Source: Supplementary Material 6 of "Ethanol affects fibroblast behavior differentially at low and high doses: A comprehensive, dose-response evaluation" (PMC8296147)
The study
The authors expose NIH 3T3 mouse embryonic fibroblasts in culture to ethanol over a wide range of concentrations, 0.005 to 10 % (v/v), and measure metabolic activity, oxidative stress, mitochondria, the actin cytoskeleton, cell stiffness and live behaviour.

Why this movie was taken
It is one of four live recordings (untreated control, 0.01 %, 1 % and 3 % ethanol); this one is the 1 % (v/v) treatment. Ethanol was added to cells sparsely seeded in a 24-well plate, and imaging was done to follow the cells from immediately after exposure. Single panel, differential interference contrast (DIC) on a spinning disc microscope, 10× objective; the cells are unstained, so there are no fluorescent markers and grey levels show only cell shape and outline. One image every 15 min for 22 h; a clock in hours is printed at top left. Scale bar 100 µm. The black bands at the sides are not part of the image.

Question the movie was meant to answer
How do individual fibroblasts behave over time in the presence of 1 % ethanol, in their shape and their fate?

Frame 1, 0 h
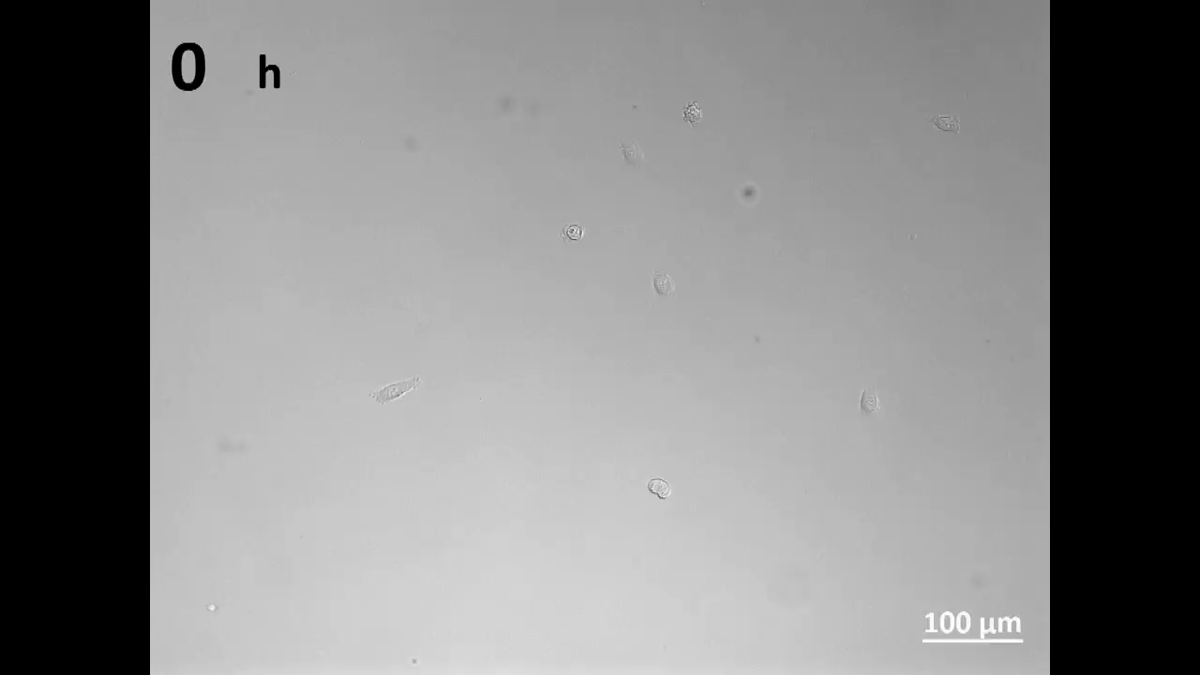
These are NIH 3T3 fibroblasts, adherent cells that normally grip the substrate through integrin adhesions, push out actin-driven lamellipodia at the front and pull in the rear with myosin. A fibroblast's outline therefore reads out the balance of adhesion, protrusion and contraction, and in healthy culture these cells spread, crawl and round up briefly to divide. Ethanol at 1 % (about 170 mM) enters membranes freely, and in other cells it perturbs lipid order, mitochondria and actin. The experiment asks whether fibroblasts can hold their shape, move and divide under that load, or retract and die.

At the start, the eight or so cells sit far apart, so each must act without neighbours, and most are poorly spread. One is elongated, roughly 45 µm long with small irregular projections at its ends, so it is clearly attached and polarized. Several are compact ovals about 20–25 µm across, one is small and round, and one is rounded with a knobbly surface, which suggests blebbing. A two-lobed cell could be a late division or two touching cells. Recent seeding, handling or the first minutes of ethanol could each explain the rounding, and a single frame cannot separate them or show which cells are viable.

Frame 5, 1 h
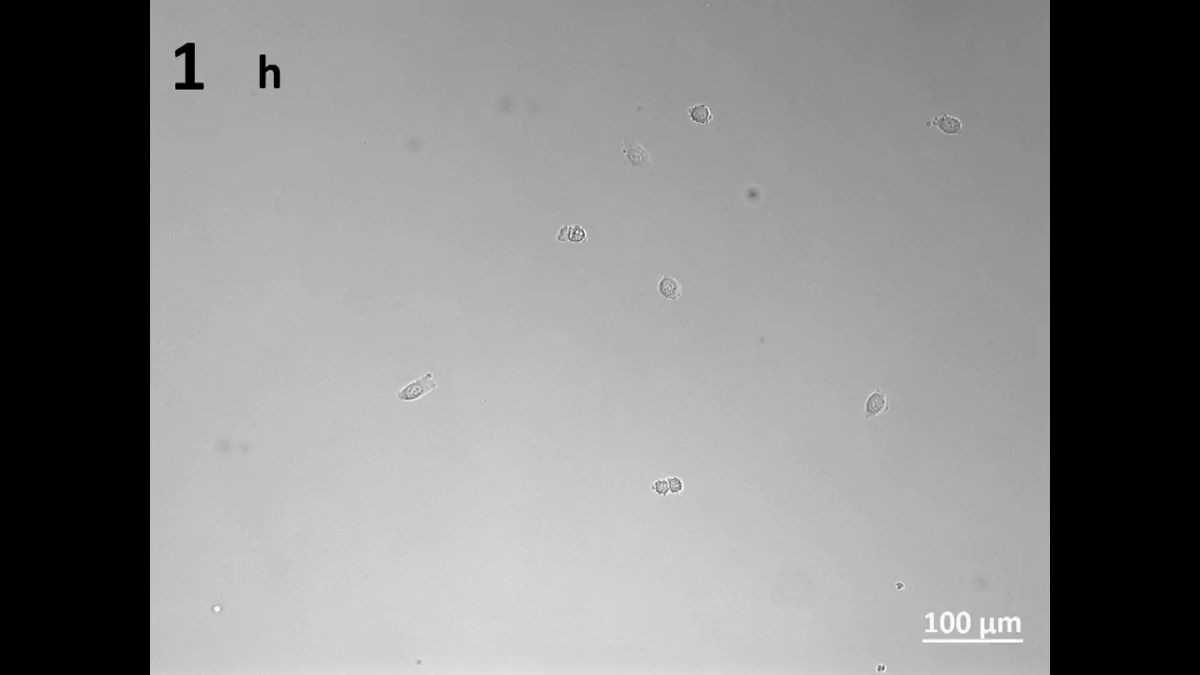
At least one fibroblast keeps a working motility machinery within the first clock hour in 1 % ethanol. The elongated cell pulls in one end by roughly 20 µm while the opposite end advances about half as far and broadens into a ragged front. The cell shortens but shifts forward, as expected when myosin contraction releases rear adhesions and actin still drives protrusion.

The two-lobed cell has become two distinct round bodies still in contact, which favours the late division suggested earlier over two cells merely touching. If so, a cell that was already in mitosis can finish it under this load. The small round cell does something different: its body stays single and about the same size, while a cluster of small knobs swells along one side. That is blebbing, in which pressure from cortical contraction probably pushes membrane off the cortex, rather than cytokinesis.

The other cells do not spread. The knobbly cell loses most of its projections and becomes a smoother sphere, and two ovals look more compact. That suggests weakened adhesion or raised cortical tension, but the sharper, darker outlines may partly be a focus change. No cell has clearly died.

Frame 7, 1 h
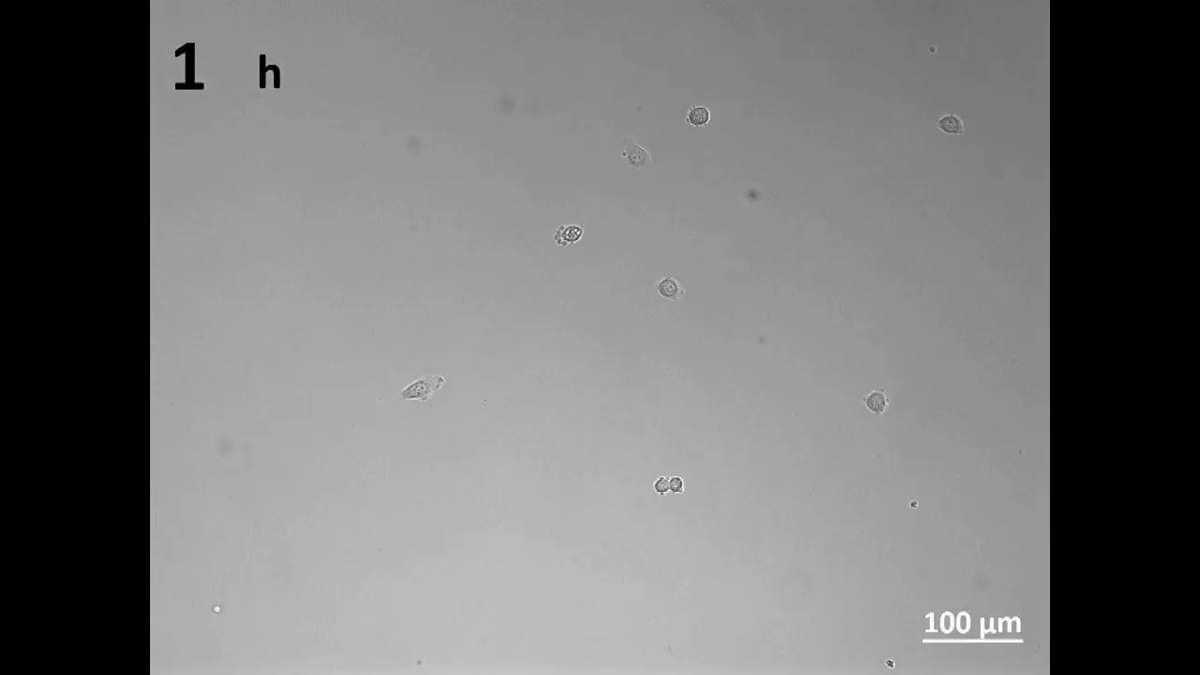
The elongated fibroblast still protrudes under 1 % ethanol and is reshaping its front. Within the same clock hour the blunt, ragged leading edge becomes a thin, tapering lobe with knobs at its margin that reaches about 10 µm further. The rear shifts by only about 4 µm, and a small bulge appears on one flank. Actin is probably still pushing along this lobe while unadhered membrane at its corners is pulled back. This is remodelling of the front more than migration.

The blebbing cell near the upper group remains a single granular oval, now with several separate small knobs along the same side. Its blebs are therefore being renewed or broken up rather than resolving into a second cell. The lower pair stays as two smooth, touching spheres, consistent with unspread daughters.

Elsewhere, the lower oval cell on the right rounds up, keeping a short fringe, and the cell above it loses its knobs on one side. Contraction or weak adhesion still seems to prevail over spreading, with no clear death.

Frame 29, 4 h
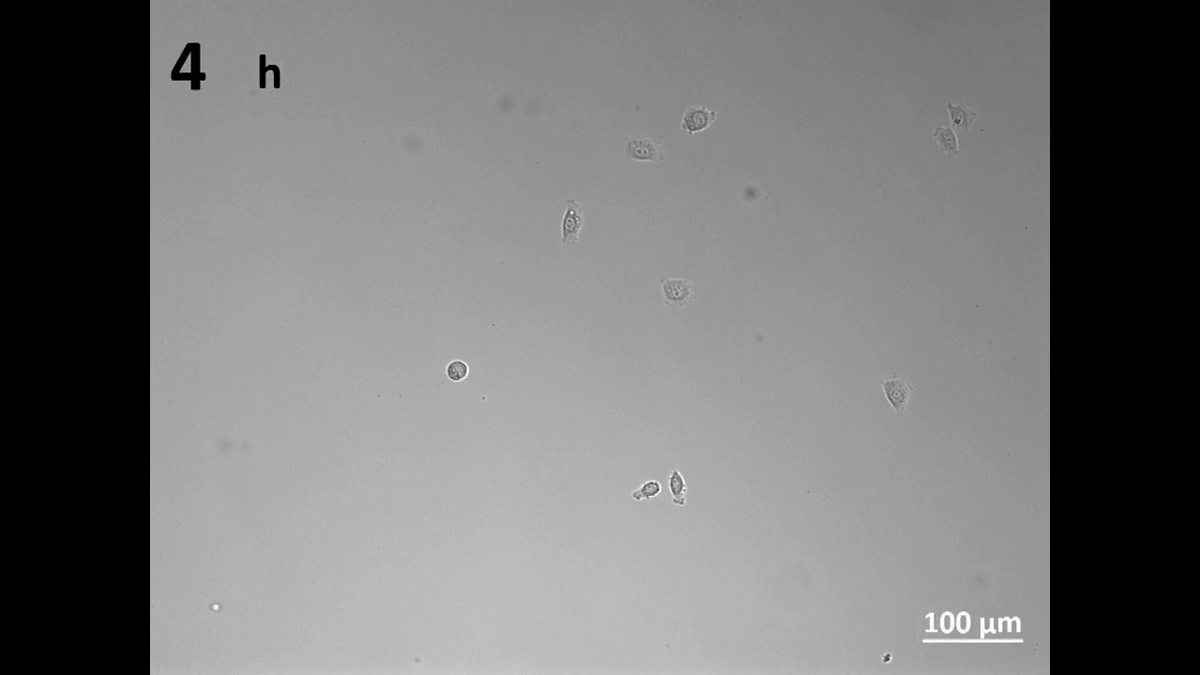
Under 1 % ethanol, the fibroblasts now rebuild adhesion, and one completes a division from start to finish. The cell at the upper right rounds into a smooth sphere by 2 h, splits into two touching bodies by 3 h, and by 4 h both daughters have flattened. Spindle function, the contractile ring and post-mitotic respreading therefore all work in this cell.

The lower pair separate and elongate, each extending short processes, which strengthens the reading of them as daughters. The blebbing cell stretches into a spindle, and most others become flatter with ragged edges. My earlier view that contraction and weak adhesion prevail no longer holds: that rounding was reversible, probably from recent seeding or a transient reaction to ethanol.

The elongated fibroblast crawls about 40 µm behind a broad front with a narrow tail, then abruptly becomes a smooth sphere about 20 µm across. Mitotic rounding is likeliest, since it lacks blebs, but detachment under stress remains possible until it divides or respreads.

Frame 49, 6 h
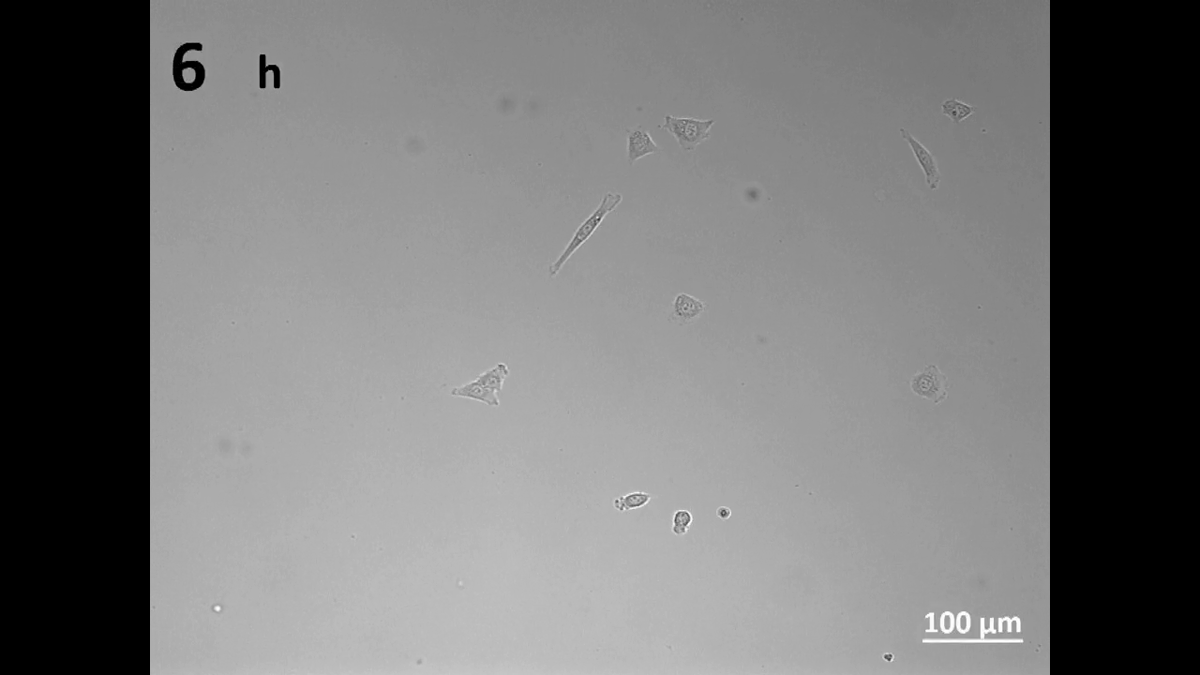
The smooth sphere was mitotic: it cleaves into two equal lobes by 5 h, so the stress-detachment alternative is ruled out. The lobes then pivot and pack together, put out small protrusions and flatten within about an hour into one ragged triangular patch. Two nucleus-like bodies seem visible inside it. These are probably daughters spreading in contact, but furrow regression leaving one binucleate cell would look alike until they part.

The earlier upper-right daughters do part, to about 60 µm, and one becomes a slender spindle. The formerly blebbing cell more than doubles its length to about 110 µm with a widened end, which requires firm adhesion at both poles. Recovery of spreading therefore continues under 1 % ethanol, at least in these cells.

The lower pair lag: one stays narrow, while the other shortens into a compact, knobbly body, probably losing adhesion. The small dark sphere beside it drifted in, so it is not evidence of fragmentation.

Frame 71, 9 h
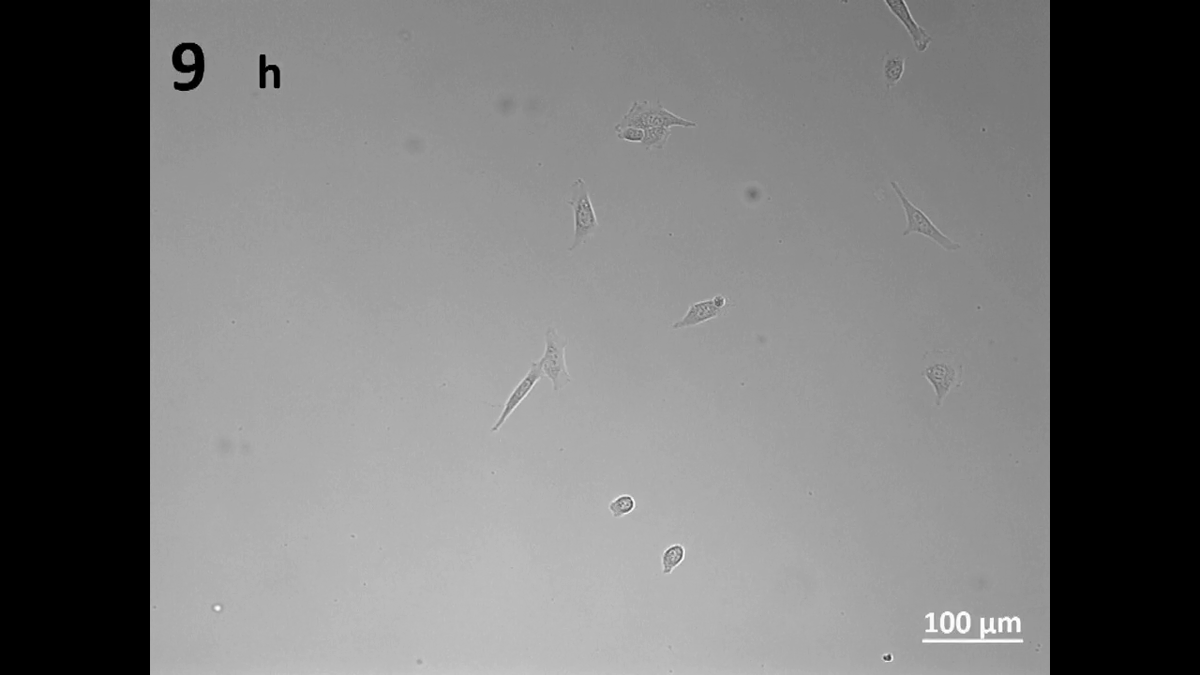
Under 1 % ethanol, most of these fibroblasts keep crawling and one divides. One of the two upper neighbours rounds into a sphere by 8 h, cleaves within the same clock hour, and its daughters flatten against the adjacent cell by 9 h. The triangular patch also resolves into two bodies that extend in different directions while still touching, which rules out the furrow regression I left open.

The long spindle loses its trailing process and contracts to a ragged oval by 8 h, then re-extends to about 70 µm. It never becomes a sphere, so this looks like rear release and repolarization, probably myosin-driven, rather than mitosis. The slender daughter at the right broadens and grows longer processes, while its sister migrates about 70 µm and becomes compact. Another fibroblast crawls in at the top.

The lower pair are the exception: hours after dividing they remain small and poorly spread, suggesting persistently weak adhesion. They are not inert, since one of them shifts nearly 40 µm behind a short knobbly process, and neither shows clear death. The drifting sphere sticks to the tip of the central cell, probably as debris or a dead cell.

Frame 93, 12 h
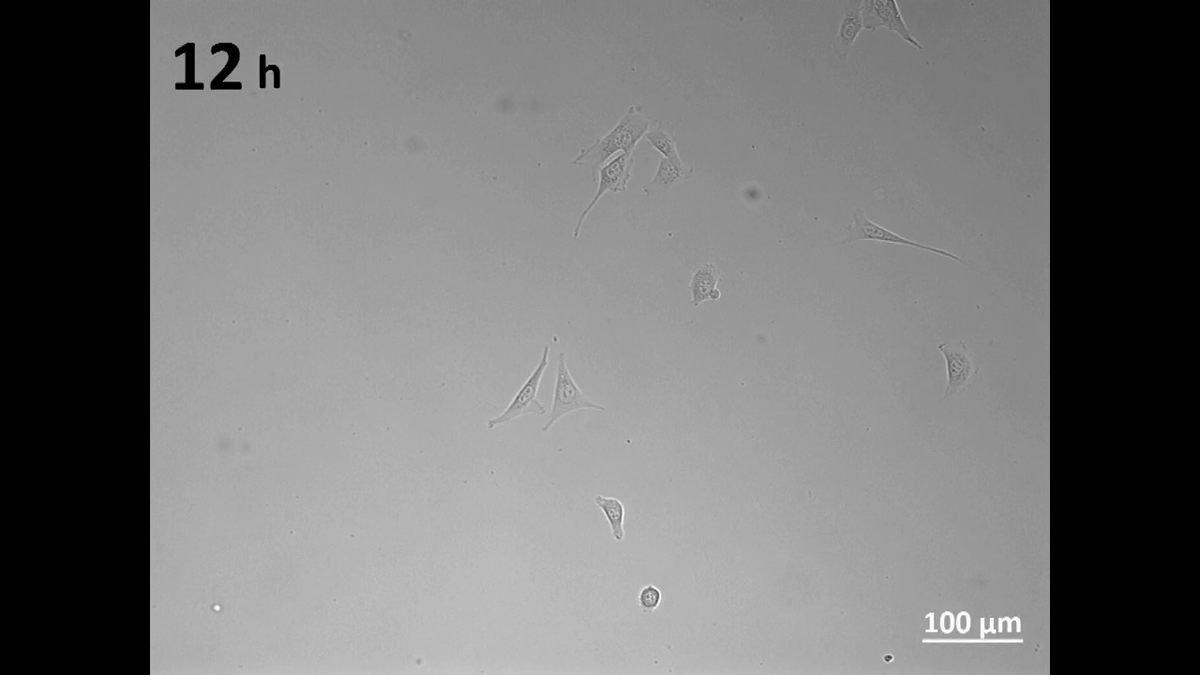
Between 9 and 12 h in 1 % ethanol, the fibroblasts mostly migrate, and I see no new division. The former long spindle holds its place until about 10 h, then crawls roughly 50 µm into the upper group behind a broad front, trailing a thin tail. The slender daughter at the right likewise polarizes: one of its long processes becomes the tail, which ends nearly 100 µm behind the nucleus, while the body advances the other way. Front protrusion therefore works, while those tails suggest rear adhesions release slowly. The compact sister first stretches to about 80 µm by 10 h, so its compactness was transient, then shortens as it meets the fibroblast at the top. Chance encounter followed by adhesion could explain both contacts.

The two daughters from the triangular patch draw apart, each now well spread with pointed processes. The central cell shortens, still carrying its attached sphere.

The lower pair diverge. One elongates to about 45 µm, so its poor spreading was at least partly reversible. The other shifts about 45 µm, then rounds up, still with a visible nucleus and a short fringe. Only about 11 h after its presumed division, adhesion loss seems likelier than mitosis, but cleavage or respreading would have to decide.

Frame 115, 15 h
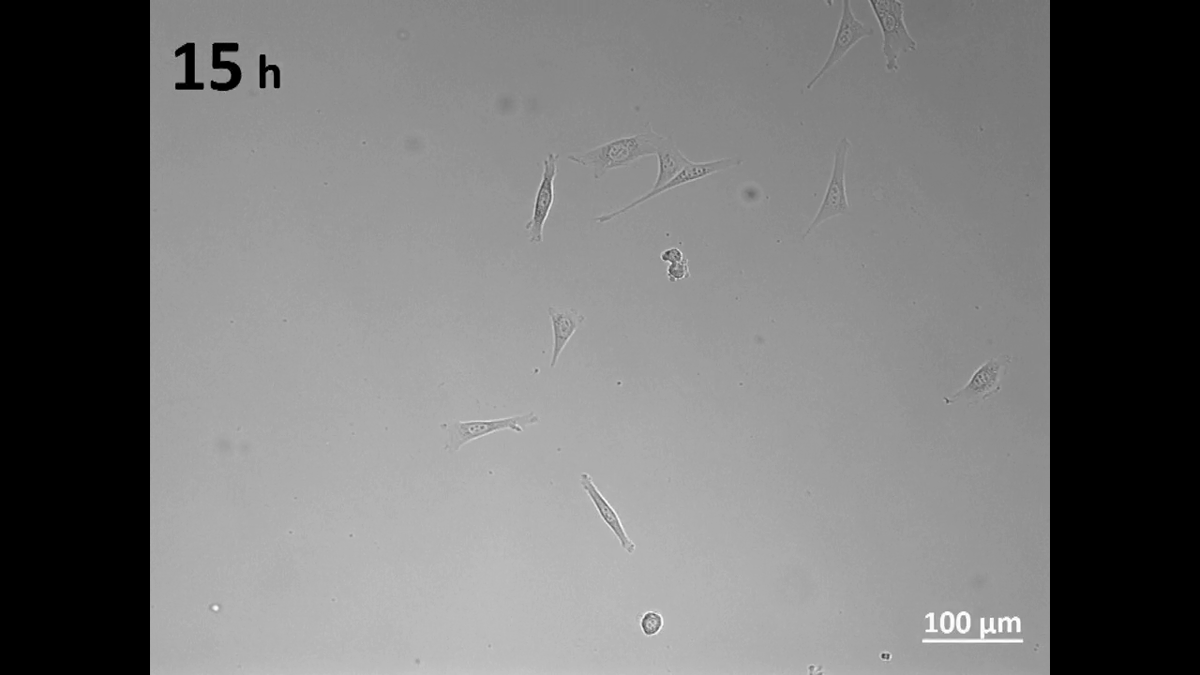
Under 1 % ethanol, the fibroblasts are still entering mitosis. The central cell, compact since about 12 h, becomes a smooth sphere late in the 14 h clock hour and is two touching bodies by 15 h. This is probably cytokinesis, although the daughters' surfaces are knobbly, perhaps partly because of the sphere the cell was carrying, and neither has respread yet.

Adhesion can also be strong. Within the upper group, one daughter of the 8 h division stretches from about 60 to 160 µm, sliding past its sister with both ends anchored.

Trailing tails can release abruptly, so my note that they let go slowly holds only up to a point. The slender right-hand daughter loses most of its long tail within the 12 h clock hour, spreads into a triangle and repolarizes along a new axis. The former long spindle crawls out of the upper group, contracts, then re-extends to about 85 µm. The triangular patch's daughters slide along each other and part to about 120 µm. Contact inhibition of locomotion could explain both separations.

The lower pair's elongating cell doubles to about 90 µm. Its sister briefly becomes pointed, then rounds again without cleaving, which favours weak adhesion over mitosis; its shape changes suggest it is alive.

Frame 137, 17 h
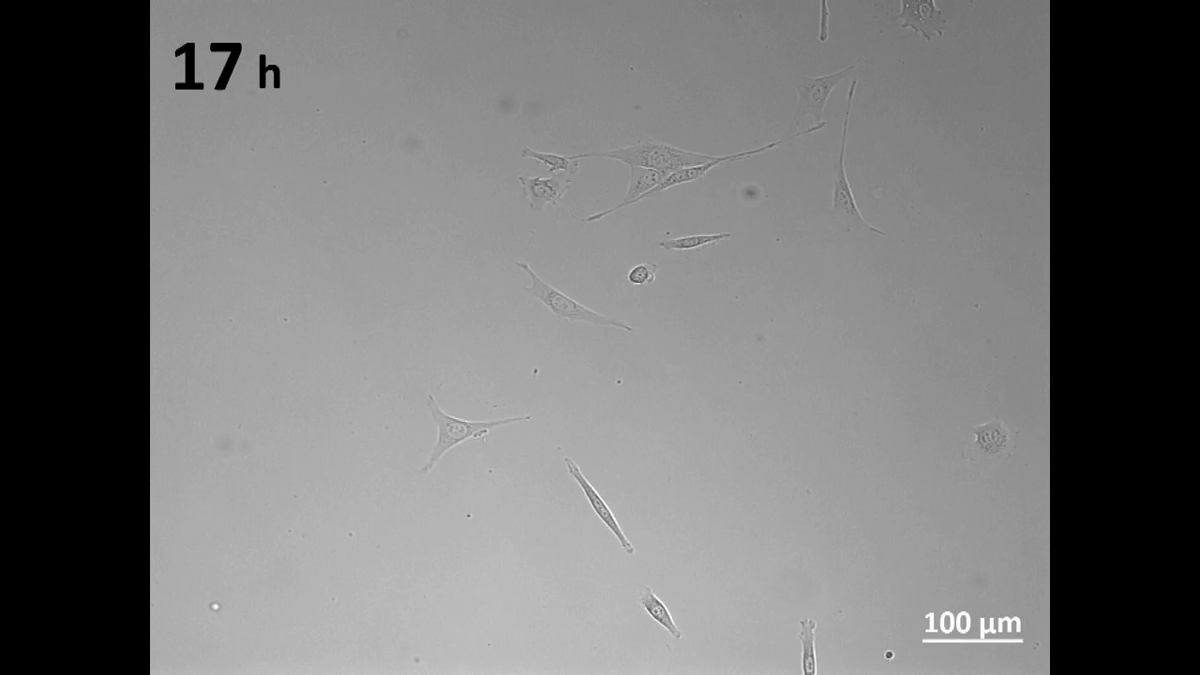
Under 1 % ethanol, the fibroblasts keep dividing 15–17 h in, and adhesion mostly recovers afterward. The former long spindle shortens, rounds into a smooth sphere by 16 h, becomes a blebby cluster within that clock hour and flattens into two ragged daughters by 17 h. The spindle, contractile ring and adhesion renewal evidently still work there; the blebbing probably reflects high cortical tension late in division.

The central pair briefly packs together, then elongates and separates, confirming cytokinesis. One daughter becomes a spindle about 70 µm long. The other, still carrying the captured sphere, twice extends to about 40 µm and rounds again, so its new adhesions do not yet hold.

The most extreme stretch is in the upper group: the elongated daughter of the 8 h division reaches about 250 µm by 17 h. Its far end is drawn out into a thread with gaps, as if the anchored tip can no longer be supplied with cytoplasm or released.

The lower pair's rounded cell finally stretches to about 55 µm without cleaving, which supports weak, reversible adhesion and shows it survived. Both triangular-patch daughters spread further: one doubles to roughly 130 µm, the other becomes three-pronged. The right-hand fibroblast loses its tail, crawls about 60 µm, then flattens into a ragged disc. No tracked cell clearly dies.

